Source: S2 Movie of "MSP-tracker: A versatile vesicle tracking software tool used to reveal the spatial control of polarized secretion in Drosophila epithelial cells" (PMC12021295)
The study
The authors use the RUSH system in the Drosophila follicular epithelium, the cell layer around the egg chamber. A tagged cargo is held in the endoplasmic reticulum (ER) by a streptavidin-KDEL hook; adding biotin frees it all at once, so its passage through the cell can be filmed. They also develop software to track vesicles.

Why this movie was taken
It is part of the basic time course for one of two cargoes, Nidogen, a soluble extracellular matrix protein. Live stage 8 egg chamber, no mutant or drug treatment described. Follicle cells express SBP-SNAP-Nidogen (SBP binds the hook) and the hook. Single greyscale panel: signal is Nidogen labelled with the dye SNAP-SiR; no second marker marks organelles or membranes. Pre-existing SNAP label outside the cells was blocked before dye labelling. By the paper's figure convention, cross-sections have apical up and basal down. A title card comes first; then one image every 5 min, clock giving minutes since biotin, last frame 30 min. Scale bar 5 µm.

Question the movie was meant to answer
After release from the ER, how does the distribution of Nidogen in the follicle cells change over time, and where does it go?

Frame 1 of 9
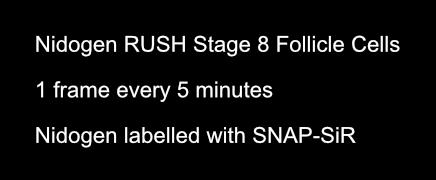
The follicle cells form a single-layered epithelium around the germline, with their apical side facing the oocyte and nurse cells and their basal side resting on a basement membrane that they build themselves (PMC10939200). Nidogen is one of its soluble glycoproteins, binding laminin and collagen IV. Like other secreted proteins, it is made in the ER, leaves at ER exit sites in COPII-dependent carriers, passes through the Golgi, which in Drosophila is scattered as many small stacks paired with exit sites, and is then carried to the plasma membrane. Because matrix proteins must reach the basal side, these cells have to sort and direct them there. Work on collagen IV in this tissue supports two competing routes: a Rab8-dependent one to the basal surface and a Rab10-dependent one to the lateral membrane, from which protein also enters the basement membrane (PMC10939200).

Normally this traffic is continuous, so its steps overlap. Here the streptavidin-KDEL hook retains SBP-SNAP-Nidogen in the ER until biotin competes it off, turning the flow into one synchronous wave. With outside SNAP label blocked beforehand, SNAP-SiR should mainly report the intracellular pool.

This opening frame is only a title card, so no cell can be judged yet. Before release, Nidogen should probably fill the ER throughout the cytoplasm, sparing nuclei; the coming images can test that, and the route and side of exit.

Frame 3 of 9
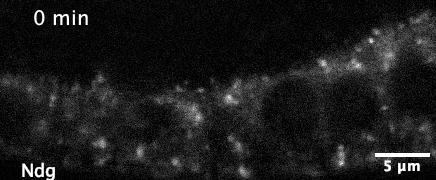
At biotin addition, the follicle cells still hold much of their Nidogen in the ER: a faint haze runs through the cytoplasm and leaves rounded dark areas, most likely nuclei. It is strongest in the apical cytoplasm above them, while the germline beyond is dark, as expected if only follicle cells supply the cargo. This fits the predicted ER pool, but that prediction was too simple, because Nidogen is also concentrated in distinct puncta near both the apical and basal sides.

Those puncta cannot yet be read as released cargo, since biotin has had essentially no time to act. They may be Nidogen that escaped the hook and sits in exit sites or Golgi stacks, dense patches of ER, or labelled protein or dye in endosomes or lysosomes; without a second marker these cannot be separated. No continuous labelled layer lines the basal side, so this image is the baseline for judging later secretion.

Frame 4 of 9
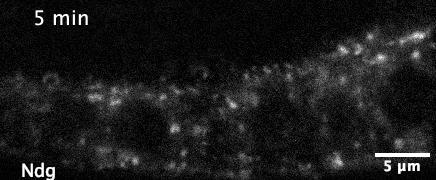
The follicle cells now appear to be gathering Nidogen from the ER into compact compartments, the expected first step once biotin frees it from the hook. Puncta are more numerous and sharper both above the nuclei and in the basal half of the cells, with about 75 distinct spots where there were about 50, while weaker haze persists around the dark nuclei. Cargo is probably concentrating at ER exit sites and entering the adjacent Golgi stacks; in the study's companion recording with a cis-Golgi marker, overlap with Nidogen is already rising at this time and peaks near 15 minutes.

Puncta were present before release and the cells have shifted in the optical section, so individual spots cannot be matched and some of this gain may be a change of plane. A short bright streak at one cell's apical edge and small rings near the apical surface could be Golgi elements or endosomes, so they are not evidence of apical secretion. No continuous labelled layer lies beneath the cells, although the outermost basal cytoplasm is slightly brighter than the cell interior: most cargo is probably still inside.

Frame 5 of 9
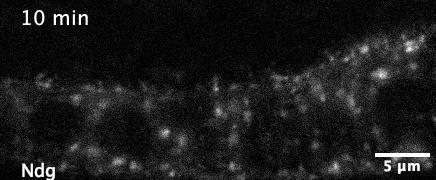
Ten minutes after release, the follicle cells still hold most of the visible Nidogen inside, in compartments spread from the apical cytoplasm, between the nuclei, to the basal side. The ER-like haze above the nuclei has thinned by about a fifth since biotin addition in the flatter part of the epithelium, although not clearly where it rises, and the average signal per cell area is unchanged. This fits cargo moving out of the ER into Golgi stacks scattered through the cytoplasm, possibly with some already in post-Golgi carriers, although the optical section has also shifted. Where the epithelium rises, elongated patches now stand out beside a nucleus, and mid-layer cells show puncta at several heights. Carriers usually move within seconds, so images 5 min apart cannot show their direction.

The apical streak has given way to a compact cluster, and the germline side stays dark. That weakens any reading of the streak as a lasting apical deposit, though a shift of plane could also explain it. Haze around the nuclei suggests some Nidogen remains in the ER. Basal puncta are clear in several cells, but similar ones existed before release, and the basal limit of the middle cells lies at the edge of the image here, so basal secretion cannot be judged.

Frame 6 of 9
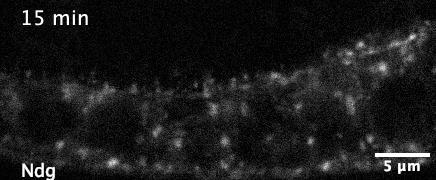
Fifteen minutes after release, the follicle cells are beginning to concentrate Nidogen along their basal side. Puncta and weak haze there now form a distinct band that stands out from the cell interior wherever its outer limit is in view, although it is beaded and still uneven. Cargo may be gathering there before export, but a band of vesicles inside the cells and matrix just outside them cannot yet be told apart, so secretion remains unproven. The apical haze of the flatter cells has thinned a little further, to about 70% of its starting level, as expected if the ER pool is draining.

Much Nidogen is still in compartments. Above one nucleus, separate patches have been replaced by an oblique, elongated cluster, while discrete puncta remain between the nuclei and near the basal side. This could be cargo filling neighbouring Golgi stacks or nearby post-Golgi compartments, although residual ER and a shifted optical section could contribute.

Small puncta now dot the apical margin of the middle cells, and a thin line runs just inside it where the epithelium rises. They might be carriers, endosomes or ER sheets beneath the membrane; the dark germline side gives no sign of released cargo spreading there.

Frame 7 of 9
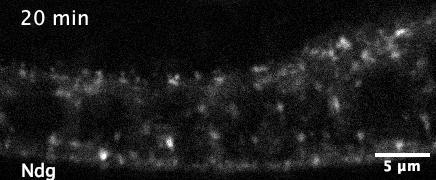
The follicle cells are probably continuing to build up Nidogen along their basal side: the beaded band of the last image has become a more even, faint strip under the middle cells, with fewer gaps between puncta. This fits cargo reaching the basal membrane or the matrix just outside it, but the gain over the last image is modest, and closely packed carriers inside the cells would look the same.

Most bright Nidogen is still in compartments. Allowing for a small shift of the whole epithelium, many puncta beside the nuclei and near the basal side keep their arrangement, so here spots can be matched between images. Such persistence suits Golgi stacks, or endosomes and lysosomes, better than fast carriers; two puncta in the basal half have brightened, one of them about twofold, perhaps from filling or focus.

Where the epithelium rises, the subapical line has given way to separate clusters, so it was not a stable apical layer. The germline side remains dark.

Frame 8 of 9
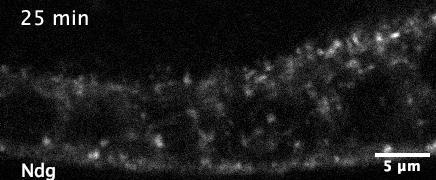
The follicle cells are probably now delivering Nidogen to their basal side: the faint strip beneath the middle cells has strengthened into a nearly continuous, beaded band that follows the basal contour into the neighbouring cells. Its persistence over two images makes a chance cluster of carriers less likely, and fits matrix building up outside the membrane with late carriers still arriving, though this resolution cannot separate the two.

The two bright basal puncta remain in matching positions after a small tissue shift, but are dimmer and broader. They may be Golgi stacks passing cargo on, or simply leaving focus, so their earlier brightening was not steady filling.

Export is far from complete. Where the epithelium rises, many small puncta now crowd beneath the apical surface, while other cells show mostly haze there. This could be Golgi elements, carriers or endosomes; the germline side stays dark, giving no sign of apical release.

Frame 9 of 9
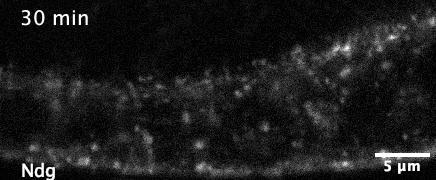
By 30 minutes the follicle cells have probably secreted part of their Nidogen basally: the basal band is brighter again, still about 1.2 µm wide and nearly continuous along the contour, with bright puncta on or just above it. Since biotin addition the signal along this edge has roughly doubled, while the average signal per cell area is almost unchanged, which suggests redistribution rather than new label. Lasting over several images as the puncta near it change, the band fits protein joining the basement membrane better than a passing group of carriers, though only a matrix or membrane marker could prove it is outside.

A faint strand about 3 µm long now runs from a punctum in the basal half of the middle cells down to this band. After allowing for tissue shift, the punctum is probably one of the two that were brightest at 20 minutes and have dimmed since. It could be a tubule or line of carriers leaving that compartment, or Nidogen along a lateral membrane; images this far apart cannot decide.

The cells still hold much cargo. Dense subapical clusters persist where the epithelium rises, a rounded patch beside the nucleus now looks elongated, and haze remains elsewhere, so Golgi transit and ER exit are probably unfinished. The germline side never brightened. Overall, Nidogen goes from ER haze and early puncta, through scattered compartments, to a basal band from about 15 minutes, with no sign of apical release.

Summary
Follicle cells make Nidogen in the ER, pass it through many scattered Golgi stacks and build it into the basement membrane beneath them. Here the ER hook held back most new cargo until biotin freed it as a wave. At 0 min Nidogen formed a cytoplasmic haze around dark nuclei, strongest apically, but puncta were already present. By 5 min the cells showed more and sharper puncta in both their apical and basal halves, which fits cargo gathering at ER exit sites and in Golgi stacks. Over the first 15 min the apical haze of the flatter cells fell by about 30%, and by 15 min a beaded basal band stood out. It became more even at 20 min and nearly continuous by 25 to 30 min, when the signal along the basal edge was about twice its starting level, probably because Nidogen was joining the matrix. Average signal per cell area barely changed, so cargo was mainly redistributed. The cells still held many puncta and some haze at 30 min, so export was unfinished. The germline side stayed dark.

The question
Nidogen moves from ER haze to scattered compartments, probably mainly Golgi, and then accumulates along the basal side. The movie answers this partly. The basal destination is well supported: the basal edge brightens gradually, with no continuous layer at 0 and 5 min (frames 3 and 4), a beaded band at 15 min (frame 6), a more even one at 20 min (frame 7), and a nearly continuous one at 25 and 30 min (frames 8 and 9). At 10 min (frame 5) the basal limit of the middle cells is at the edge of the image, so the exact onset is uncertain. No apical layer forms, whereas the apical cargo Cadherin99c makes a bright apical line by about 20 min in the study's companion recording of stage 9 cells; a small soluble release that spread away apically could still be missed. The intermediate steps are inferred here, because no marker identifies ER, Golgi or membrane, but companion recordings of Nidogen with markers fit them: overlap with Golgi markers peaks near 15 min, and Nidogen then gathers at the rim labelled by the basal membrane marker. Whether the band in this movie is outside the cells is probable rather than proven, and images 5 min apart cannot show carrier routes. Focus shifts also limit comparison of amounts.

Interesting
1. Dense Nidogen puncta persist beneath the apical surface at 30 min where the epithelium rises, and haze there does not clearly fall as it does in the flatter cells, although the cargo accumulates basally. Apical Golgi stacks may process basal cargo, which would then need long-range transport; the study's fast recording of stage 8 cells at 23 min shows Nidogen vesicles travelling both apically and basally. The pattern is clear; its meaning is uncertain. Golgi and endosome markers in these same cells could test this.

2. A faint strand, about 3 µm long, links a punctum in the basal half of the middle cells to the basal band at 30 min, and a less distinct chain of spots lies nearby at 25 min. The strand's punctum is probably one that was brightest at 20 min and then dimmed, so it may be a compartment emptying through a tubule or along a microtubule track. It could also be Nidogen secreted laterally, as happens to collagen IV through Rab10 in this tissue (PMC10939200). Confidence is low. A membrane marker, Rab10 labelling, fast imaging and microtubule depolymerisation would separate these.

3. Bright puncta exist at biotin addition. They could be leaked cargo, dense ER, or endosomes and lysosomes holding protein or dye. In the companion recordings many Nidogen puncta in the first minutes lie away from the cis- and trans-Golgi markers, so they are unlikely to be only leaked cargo in Golgi. Their presence is certain, their identity unknown. A no-biotin time course, endosome and lysosome markers and dye-treated cells lacking SNAP would help.

